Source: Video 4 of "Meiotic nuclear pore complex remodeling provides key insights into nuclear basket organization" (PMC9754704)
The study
The authors use time-lapse fluorescence microscopy of budding yeast (Saccharomyces cerevisiae, SK1 background) to ask how the parts of the nuclear pore complex behave while cells go through meiosis and form gametes. GFP-tagged proteins from different parts of the pore complex are each filmed with a tagged histone.

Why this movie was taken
It is part of the basic description of individual pore proteins in otherwise unmutated cells. One cell in sporulation medium (strain UB14648) carries Mlp1-GFP, a protein of the nuclear basket (the part of the pore complex on the nuclear side), and Htb1-mCherry, a histone marking chromatin. Left panel: merge, GFP in green and histone in magenta. Right panel: one channel in grey, unlabelled, most likely Mlp1-GFP alone. Each frame is a maximum intensity projection over 8 µm; frames are 5 min apart, 46 in all, played at four per second. No clock is printed. Scale bar 2 µm.

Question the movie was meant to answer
Where is Mlp1-GFP relative to the chromatin as the cell goes through the meiotic divisions, and does its distribution change at any point?

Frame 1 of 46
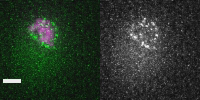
This diploid yeast cell is still before its first meiotic division, with a single nucleus whose chromatin, marked by Htb1-mCherry, forms one irregular, lobed mass. Mlp1-GFP sits in discrete puncta around that mass, as expected for a basket protein held at nuclear pores. The puncta lying over the chromatin are probably on the upper and lower faces of the envelope, flattened onto it by the projection. Each punctum is probably a pore or a cluster of pores. The lobed chromatin would fit meiotic prophase I, but the histone alone cannot stage it. The weak haze beside the nucleus is probably cytoplasmic background or autofluorescence.

Mlp1 is a long coiled-coil protein that helps build the basket, anchored to the pore core on its nuclear side, where it contributes to mRNA quality control and contacts chromatin. Budding yeast divides its nucleus without dismantling the envelope, so one nucleus must be partitioned through two divisions into four gamete nuclei. Earlier work showed that many core pore proteins are left outside the gamete nuclei during meiosis II. The movie asks whether Mlp1 follows the envelope and its pores, leaves them, or stays with the chromatin. For now, it marks the periphery of an intact nucleus.

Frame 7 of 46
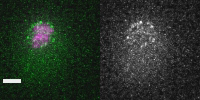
The nucleus stays undivided through these 30 minutes, while its chromatin is reshaped between successive 5-min frames: lobed, then rounder, broad, compact and finally elongated, with no lasting split into two masses. This restlessness fits prophase I, when, from other work, cytoplasmic actin cables pull on telomeres through protein bridges across the envelope. Whole-nucleus rotation could contribute, and 5-min sampling cannot separate the two.

Mlp1 remains in puncta around the nucleus, so the basket protein has not visibly left the envelope. The puncta change arrangement from frame to frame, probably as pores move with the deforming envelope. In the last few frames some stand clear of the histone mass, showing that Mlp1 follows the nuclear boundary rather than the chromatin's outline. The space between could be nucleoplasm around more compact chromatin, or the histone-poor nucleolus, although Mlp1 is scarce beside the nucleolus in vegetative cells. The puncta look somewhat fainter now, but bleaching or focus could explain that.

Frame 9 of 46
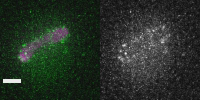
The nucleus has entered anaphase I. Its chromatin was still one compact mass at 35 min, and within the next 5 min it stretched into a bar about 6 µm long with two thicker ends joined by a thinner, dimmer bridge. Separase has probably cut cohesin along the chromosome arms, letting the spindle, unlabelled here, pull homologues apart inside the closed envelope. The bridge is probably trailing arms or late-separating rDNA. With anaphase this close, some of the preceding frames were probably metaphase I, not all prophase I.

Mlp1 goes with the dividing nucleus. At 35 min its puncta ringed the nucleus, several standing clear of the histone. Now they border both chromatin lobes, with weaker ones along the bridge, so the basket protein is being shared between the halves, with no pores visibly left behind. The brightest puncta keep nearly 90% of their contrast, within the scatter of earlier frames, so Mlp1 shows no clear detachment in anaphase I. Not every basket protein does this: in the companion cell carrying Nup60-GFP, the puncta lose about 40% of their contrast and the signal turns diffuse at this same stage. Mlp1 therefore seems not to need a full complement of bound Nup60 to stay at the envelope for these few minutes.

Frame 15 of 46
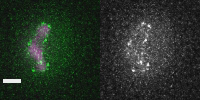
The cell finishes meiosis I and enters the interval before, or the opening of, meiosis II. By 45 min the chromatin bridge had resolved into two masses about 5 µm apart, so the trailing arms or rDNA had separated. The masses came back to about 4 µm apart by 50 min and stayed rounded to lobed until about 60 min, with tails tapering toward each other, before lengthening and closing up into the bent chain seen now, about 5 µm end to end. Loss of the stiff anaphase I spindle could let them drift back, especially if a neck of envelope still joins them, as reported from other yeast work. Overlap in the projection would also make separate nuclei look continuous. The narrower shape may reflect meiosis II spindles assembling or starting to elongate, but four masses are not yet resolved.

Mlp1 outlines both products throughout and now forms crisp puncta along the chain, some just clear of the histone. The basket protein was therefore inherited by both halves and remains at the nuclear periphery across the whole of meiosis I.

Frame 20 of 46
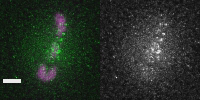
The cell goes through anaphase II, and Mlp1 stops following the bulk of the chromatin. The bent chain first gathered into a compact cluster, so spindle elongation had probably not begun at 70 min. At 80-85 min chromatin lobes pushed out in several directions, and by 95 min they lie about 7 µm apart end to end: a U-shaped pair at one end and an elongated, probably double, mass at the other.

The bright Mlp1 puncta did not move out with them. They ringed the emerging lobes' common base, and at 90 min neither outgoing group carried a punctum above noise, so exclusion was nearly complete at both ends. Five minutes later a few distinct puncta lie on the elongated mass and along the line back to the centre, while the U-shaped pair has only a diffuse haze. Mlp1 is probably beginning to reach one pair of nuclei first, although a stretched neck of old envelope could also carry puncta there.

The central puncta fit pores being held outside the forming gamete nuclei, as reported for the pore core (PMC6711709). Whether Mlp1 there is still attached cannot be told without a core marker. The histone they surround is draining: it falls from roughly two-fifths of the total at 90 min to a fifth at 95 min while the outer masses gain, so chromosomes are probably still being drawn out, or soluble histone is being taken up.

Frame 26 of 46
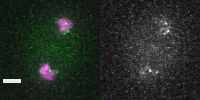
Meiosis II has finished, and Mlp1 returns to the gamete nuclei. The histone resolved into two pairs at 110 min. Each pair then looks like one brighter, more compact mass, probably because neighbouring nuclei overlap in projection.

The central Mlp1 cluster thinned at 100 min, broke into a few histone-free puncta by 105-110 min and was nearly gone by 115 min. Mlp1 reached the second pair of nuclei by 100 min, stood out as separate puncta on both by 105 min and was clear around both by 125 min.

Most basket protein has therefore probably come off the excluded pores and been re-imported onto pores in the gamete envelopes, as proposed for other basket proteins, which return within about 30 min (PMC6711709). Destruction of the old pores is an unlikely reason for the central loss: in the companion cell with the core protein Pom34, the excluded cluster is still bright half an hour or more after anaphase II. Selective turnover of Mlp1 with new synthesis could look similar, and only photoconversion would separate the two. The central histone was gone by 105 min while the gamete masses gained a similar amount, so it probably joined the gametes as late chromosomes or re-imported histone and was not thrown away with the old pores.

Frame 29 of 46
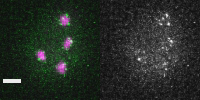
The four gamete nuclei are now plainly separate, and Mlp1 is at the edge of each. Through 135 min the chromatin stayed in two groups, the lower one visibly double. By 140 min there are four compact masses of roughly 1.2 µm, adjacent ones about 2.5-3 µm apart, which supports the earlier reading that paired nuclei were overlapping.

A move this abrupt, an hour after the anaphase II lobes first appeared, is unlikely to be spindle-driven. More probably the spores are rounding up and repacking after their plasma membranes closed, though no membrane is labelled. The companion cells with Nup60 and Pom34 make the same jump within one 5-min step, about 50-70 min after their anaphase II begins, so it looks like a regular step and chance rotation of this cell is a poorer explanation. Vacuole lysis, which destroys material left outside spores hours after the divisions (PMC6711709), is an unlikely trigger, because in the Pom34 cell the excluded pores survive the jump.

Mlp1 puncta weakened at 130 min, then recovered, so that dip was probably focus or noise. Now they border all four nuclei unequally, with no central cluster re-forming. The basket protein's return therefore looks lasting and reaches every gamete, probably on rebuilt or inherited pores.

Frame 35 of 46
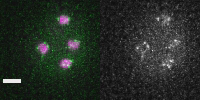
The four gamete nuclei settle into their spores, and Mlp1 stays with them. From 140 to 170 min they mostly drift and turn, adjacent nuclei remaining about 2.2-3.6 µm apart, with one brief shift of about 0.7 µm at 160 min, so the abrupt repositioning at 140 min was not the start of continuing movement. The histone masses change from irregular or elongated to rounder, more even discs: on average they were about 1.3-1.4 times longer than wide until 150 min and about 1.1-1.2 times from 160 min, and they broaden by only about a tenth. Nuclei in the companion Nup60 cell also start elongated and round up within about 25 min of the same repositioning. The nuclei were probably deformed as they were carried to new places and then recovered their shape; chromatin loosening could contribute little.

Mlp1 puncta flicker between frames but border every nucleus, and by 170 min they partly encircle one as separate spots around its chromatin. A lone punctum between two nuclei at 145 min does not persist as a separate deposit and may have belonged to a neighbouring envelope. The basket protein's return has thus lasted about 45 min since it became clear, which fits stable docking at gamete pores. Any continuing pore assembly is too slight to separate from noise here.

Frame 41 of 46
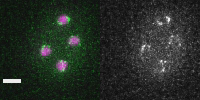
The gamete nuclei hold their places inside the forming spores, and Mlp1 stays docked at the edge of all four through 200 min, about 75 min after its return became clear. Each nucleus shifts by no more than about half a micrometre between frames, with no directed separation, as expected if each is now confined to its own spore, although spore boundaries are unlabelled.

The chromatin masses remain about 1.2 µm across and keep the rounder shape they reached earlier. One turns oblong at 175 min, but only for that frame; from 180 to 200 min the four average about 1.1-1.2 times longer than wide. Tumbling of lastingly oblong nuclei would keep giving elongated views, so the rounding is probably a real change of shape that has finished.

Mlp1 puncta rearrange between frames, sometimes partly ringing a nucleus and sometimes joining into short arcs, clearest at one nucleus at 195-200 min. In vegetative cells Mlp1 is scarce where the envelope borders the nucleolus, so an incomplete rim could reflect that domain, but uneven pore clustering or nuclear orientation would look alike. No central deposit reappears, so Mlp1's retention in gametes looks stable.

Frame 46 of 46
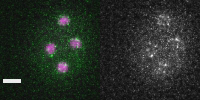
The four gamete nuclei keep Mlp1 at their edges to the end of the movie at 225 min, about 100 min after its return became clear. They still only jostle: one shifts about half a micrometre in the last 5 min, with no lasting trend, as expected of nuclei held in separate spores.

Mlp1 puncta rearrange in every frame. At 215 min they nearly ring the nucleus that showed only arcs at 200 min, so those gaps probably came from orientation or sparse pores, and my suggestion of a nucleolar domain gains no support. The puncta fade at two nuclei at 210 min and recover by 215 min, so the weaker signal in the last frame is not evidence of loss.

Over the whole movie, Mlp1 tracks the nuclear periphery through meiosis I, stays largely behind as chromatin leaves in meiosis II, then reappears on all four gamete nuclei. This suggests the basket protein is salvaged from excluded pores, though new synthesis remains possible.

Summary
A budding yeast cell passes one nucleus through two divisions without dismantling its envelope, so pore proteins must be inherited, left outside the gametes or recovered. Mlp1 sat in puncta around the single nucleus, whose chromatin kept changing shape, until about 35 min. At 40 min, in anaphase I, the chromatin stretched to about 6 µm and Mlp1 lined both ends with no clear loss of punctum contrast, unlike Nup60 in a companion cell; two products were resolved by 45 min and both kept Mlp1. During anaphase II (about 80-95 min) chromatin lobes moved outward while the bright Mlp1 puncta stayed in the middle, probably on pores excluded from the forming gamete nuclei; at 90 min neither outgoing group carried Mlp1 above noise. Puncta appeared at one pair of nuclei at 95 min and at the other by 100 min, were distinct on both by 105 min and clear by 125 min, while the central cluster dispersed between 100 and 115 min. Four nuclei separated visibly at 140 min, rounded up by about 160 min, and each carried peripheral Mlp1 to 225 min. Most simply, Mlp1 detached from excluded pores and was re-imported, although selective turnover with new synthesis could look similar.

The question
Mlp1 borders the chromatin through meiosis I (frames 1-15), stays behind as chromatin leaves in anaphase II (frames 17-19), then returns to the gamete nuclei (first at one pair in frame 20, weakly at both from frame 21, clearly by frame 26) and remains there (frames 29-46). Its distribution therefore does change, specifically in meiosis II. The movie answers the question clearly for this cell's overall sequence, but only partly for detail: the signal is noisy, projection merges neighbouring nuclei, and 5-min sampling blurs the transition. It cannot show whether Mlp1 left the pores or whether the returning protein is the same pool. Companion movies help: the core protein Pom34 largely persists outside the gametes to the end of its movie, so loss of the central Mlp1 is unlikely to mean that the pores were destroyed, and other basket proteins are known to return within about 30 min (PMC6711709). How typical this cell is for Mlp1 remains untested here.

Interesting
First, histone surrounded by the central Mlp1 fell from about two-fifths of the total at 90 min to none by 105 min, while the gamete masses gained a similar amount. It was therefore probably delivered to the gametes, as late chromosomes or re-imported histone, and not discarded with old pores. Moderate confidence, because projected intensity is only a rough measure; film a free nucleoplasmic reporter alongside a tagged chromosome to tell the two routes apart.

Second, Mlp1 reappeared at one pair of nuclei about 5 min before the other, after both had been bare at 90 min. The two halves may finish meiosis II slightly out of step, or a neck of old envelope may have carried puncta toward one pair. Low confidence, because focus or overlap could mimic this; faster three-dimensional imaging of many cells with a core-pore and spore-membrane marker would test it.

Third, the gamete nuclei spread abruptly between 135 and 140 min, elongated, then rounded up and only jostled. The Nup60 and Pom34 companion cells make the same jump about 50-70 min after anaphase II begins, so it looks like a regular step, probably spores repacking after their membranes close. Vacuole lysis is an unlikely trigger, since excluded Pom34 survives the jump by more than 90 min. Moderate confidence in the step, low in its cause; film a spore-membrane marker and ask whether the jump coincides with closure.

